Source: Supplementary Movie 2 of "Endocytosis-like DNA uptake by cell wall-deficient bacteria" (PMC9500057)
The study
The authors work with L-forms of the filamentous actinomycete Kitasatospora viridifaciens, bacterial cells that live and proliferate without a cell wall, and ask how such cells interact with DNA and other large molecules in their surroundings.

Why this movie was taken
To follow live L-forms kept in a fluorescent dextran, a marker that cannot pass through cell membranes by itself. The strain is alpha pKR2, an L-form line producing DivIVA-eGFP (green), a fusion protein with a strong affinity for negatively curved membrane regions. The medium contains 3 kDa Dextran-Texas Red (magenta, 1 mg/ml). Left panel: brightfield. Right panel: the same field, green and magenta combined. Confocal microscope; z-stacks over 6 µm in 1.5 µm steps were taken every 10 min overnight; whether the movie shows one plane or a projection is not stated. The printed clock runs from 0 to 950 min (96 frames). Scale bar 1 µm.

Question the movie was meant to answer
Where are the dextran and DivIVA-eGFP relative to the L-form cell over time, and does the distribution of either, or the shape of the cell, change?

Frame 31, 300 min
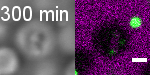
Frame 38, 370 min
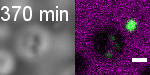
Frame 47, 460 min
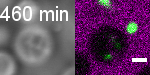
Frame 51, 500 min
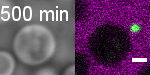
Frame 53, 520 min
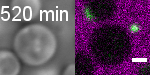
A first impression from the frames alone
DivIVA sites occupy nearly fixed positions before the round compartment appears and later lie at opposite parts of its rim. Frames: from 300 min the lower site and upper pair bracket the dextran strip; from 730 min the lower site and upper band bracket the round compartment. By eye on the contact sheets, lower-to-upper spacing is about 1.1-1.2 um before and after rounding, close to the compartment's first round diameter of 1.0-1.1 um. Inference: these sites may be pre-existing landmarks, such as a fold lip, contacts or self-assembled scaffolds, that set where and how wide the compartment becomes. Alternatively, DivIVA only settles at stable membrane junctions. If spacing stays constant while the compartment widens to 1.35 um, the foci do not simply ride on an expanding rim.

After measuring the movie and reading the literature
Curvature-seeking protein spots flank a forming internal vesicle
In the one wall-less bacterial cell that could be followed, spots of a protein that prefers inward-curved membrane stay beside a membrane infolding while it rounds into an internal compartment; two spots hardly move and a third slides about 0.3 micrometres, and whether they guide the fold or merely mark it was not tested.

Needed tests that could not be run: no membrane dye, no fine z-stack, no second cell with DivIVA. Everything below is 1 of 1 cell. Whether the spots guide the fold is untested.

An L-form folds its membrane inward, and DivIVA-eGFP spots lie beside the fold. The first reader proposed that they are fixed landmarks that set where, and how wide, the compartment becomes.

The spots are real. From 300 min a lower spot (L) and an upper pair (A, B) flank the dextran strip. L keeps its offset from a neighbouring particle within about 0.1 um for some ten hours, and the L-to-A vector changes little. 'Nearly fixed' therefore holds for two of three sites. B moves: at matched focus L-B grows from 0.83 to 1.08 um and A-B shrinks from 0.62 to 0.36 um, well above the 0.02 um recovery error.

The geometry does not favour a width template. When the compartment first looks round (570-650 min), L lies outside it and the upper signal mostly over it; near-rim positions come from about 720-730 min. Lower-to-upper spacing then rises from 1.06 to 1.18 um while brightfield diameter goes from about 1.0 to 1.33 um, partly through focus drift.

The order of events is less clear than I first wrote. The spots fade whenever the equator is in focus, and focus shifts just as spots and strip become obvious. A check against same-radius control positions finds weak signal at L's place in all six windows from 120 to 290 min, before the clear strip; B's place is not above control until 260-290 min, and A's only in the earliest and last frames. This favours early presence of one site. A faint early dextran asymmetry means an out-of-focus fold cannot be excluded.

The source paper already reports the core finding for this cell: arrows at 290 and 300 min, foci on either side of the invaginated membrane, rings in other cells. It shows that cells without divIVA form vesicles (two observations) and transform equally well (n = 5), and that dextran enters vesicles without the fusion. DivIVA is thus dispensable for formation; vesicle place and width were not measured.

Best reading (inference, about 70%): DivIVA marks curved parts of a fold and is rearranged as it rounds. Independently assembled or surface-stuck clusters are next (about 15%), supported by L's immobility, the separate focus in Fig. 2f and the few-foci habit of DivIVAmin in these L-forms; a landmark is about 10%.

What is new is small: one cell, tracked, with stationary and sliding sites.

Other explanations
R1, landmark that sets site or width of the compartment, about 10% (raised after). For: L detectable in 6 of 6 windows 120-290 min before the clear strip; L and A near-stationary; L-A close to the first round diameter. Against: spots not at the rim when the compartment first rounds, B moves, L-U rises with diameter; divIVA deletion still gives vesicles (2 observations, one culture) and unchanged transformation (n = 5). The deletion shows DivIVA is dispensable for formation; it does not test size or site.
R2, self-assembled or surface-pinned clusters with the fold beside them, about 15%. For: L fixed relative to a neighbouring particle and faintly present early; separate focus in Fig. 2f cell 1; DivIVAmin-eGFP forms one or a few foci in L-forms. Against: B moves while the fold rounds; the spots stay adjacent to it throughout.
R3, focus or projection only, about 5%. For: visibility follows focus. Against: return to the same relative positions after two defocus episodes; matched-focus shifts exceed the 0.02 um error.

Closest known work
Nearest: PMC9500057 (source, opened): same cell, same spots flanking the fold, DivIVA dispensable. Left as new: tracking only (two near-fixed sites, one sliding; late rim alignment; faint early L), in 1 cell. PMC12585849 (passages opened): K. viridifaciens L-forms; DivIVAmin one or few foci, B. subtilis DivIVA many; no vesicle link in the passages found. PMC8348161 (passages opened): C. difficile DivIVA binds cardiolipin and remodels bilayers; in vitro. PMC5123018 (passages opened): Listeria L-form vesicles by invagination; no DivIVA match. PMC3297577 (abstract; text search in a check gave no match): Streptomyces DivIVA foci at future branch sites, a landmark analogy in walled hyphae.

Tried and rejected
My earlier statement that no interval shows spots without a strip was too strong and is withdrawn: a check finds weak L signal at frames 13-28. Early upper spots are not one-to-one with the later A/B pair: one early spot sits at A's place, another to its left, and both fade by about frames 16-19. Dextran-disc fits at frames 30-56 are unstable because the strip is not round, discarded; brightfield rims at frames 58-60 are poor; A fits at frames 92-96 are unreliable. Mann-Whitney p not used: frames are not independent. Movies 5-7 cannot serve as DivIVA controls.

